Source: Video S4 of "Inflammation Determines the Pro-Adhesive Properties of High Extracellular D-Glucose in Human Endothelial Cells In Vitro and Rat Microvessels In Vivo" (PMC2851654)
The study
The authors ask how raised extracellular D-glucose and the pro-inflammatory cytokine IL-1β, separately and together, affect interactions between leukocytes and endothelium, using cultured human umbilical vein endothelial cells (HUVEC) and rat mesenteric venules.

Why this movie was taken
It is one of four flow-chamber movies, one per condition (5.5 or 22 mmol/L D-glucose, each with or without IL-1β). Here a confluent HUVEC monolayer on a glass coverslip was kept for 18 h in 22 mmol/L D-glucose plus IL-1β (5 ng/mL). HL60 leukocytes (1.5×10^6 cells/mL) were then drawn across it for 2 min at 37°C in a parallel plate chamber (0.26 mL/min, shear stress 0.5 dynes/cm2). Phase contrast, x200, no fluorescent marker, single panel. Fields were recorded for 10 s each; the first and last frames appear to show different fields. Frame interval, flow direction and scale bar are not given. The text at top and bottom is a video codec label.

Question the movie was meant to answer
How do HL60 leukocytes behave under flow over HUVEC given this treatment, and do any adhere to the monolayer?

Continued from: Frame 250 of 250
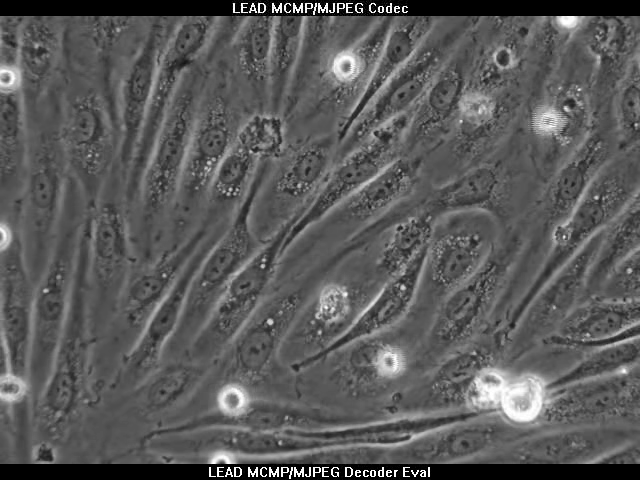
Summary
The HUVEC monolayer acts as a venule-like wall whose bonds must resist the drag of flow on HL60 cells. In frames 1–31 the stage visits different fields, with bound leukocytes travelling with the endothelium beneath them. An unbound cell sweeps past at frame 31. Over the settled field (frames 32–250), the monolayer supports several behaviours at once. Rollers creep, pause and lurch, each largely on its own schedule though some releases coincide (for example near frame 153), crossing from one endothelial cell to the next (frames 52–154). This fits small numbers of short-lived bonds. Three round cells that stay almost fixed at first let go and roll, two near frames 98–113 and one near frame 169, so holding here is often a long pause. A larger roller runs about five diameters between frames 154 and 173, then slows against a bound cell without being captured by it. One roller escapes and another breaks loose by frame 235; the latter is apparently recaptured by frame 250. Meanwhile the oval cell, two granular cells and the cluster's main body stay fixed against the endothelium; the oval cell shifts only about a sixth of a diameter, across the flow. Integrins binding VCAM-1 or ICAM-1 probably hold them. E-selectin is the usual rolling partner, but in static HUVEC given one dose of IL-1β it is near baseline by 16 h (PMC3286450), and α4β1 on VCAM-1 can also support rolling (PMC3410440), so the rolling bond is open. No timescale is given, so times are frame numbers.

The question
HL60 cells do interact with and adhere to this monolayer: most visible ones roll or creep, a minority stay fixed, and a few pass unbound. Frames 52–250 show this best. Rolling is clear at 52, 85 and 140, transit without capture at 31, 143 and 164–180, escape at 214–231. The oval cell and cluster body keep their places against the same endothelial landmarks at 85, 154 and 250. The answer is clear for rolling and partial for firm adhesion, since the observation is short and late releases blur the boundary. The companion movies give context. Without IL-1β, in normal or high glucose, cells cross without visible holding, typically at about one diameter per frame. With IL-1β in normal glucose, one cell stays fixed and a few roll while many pass. Here roughly a dozen round cells are bound at once and few pass. So IL-1β goes with capture and high glucose alone shows none; more capture with both is suggested, but one or two chosen fields per condition cannot establish it or identify the molecules. That needs counts over many fields and blocking experiments.

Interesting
1. Two granular, halo-free cells never move. They may be leukocytes flattened onto or beneath the endothelium, or loosening endothelial cells. Confidence in their identity is low. CD45 and VE-cadherin staining with confocal sections would decide.

2. Two different cells roll away from the cluster. One arrives from upstream, touches the main body around frames 93–130, slides along it and moves on. The other belongs to the cluster when it comes into view, starts to separate near frame 150 and runs off after 219. Both events are certain; their causes are not. Bound leukocytes may briefly brake others through PSGL-1 and L-selectin, disturbed flow may do so, or a clump may be breaking up after landing. Blocking PSGL-1 or L-selectin and filming cluster formation would test this.

3. Within one flow, cells range from fixed to creeping to running, single cells switch between these states, and contact slows some without holding them. Differences could lie in the leukocyte's ligands and integrin state or in local endothelial adhesion-molecule density. Confidence in the variation is high, in its cause low. Blocking E-selectin, α4β1 or β2 integrin, and mapping tracks onto post-stained E-selectin and VCAM-1, would separate these.

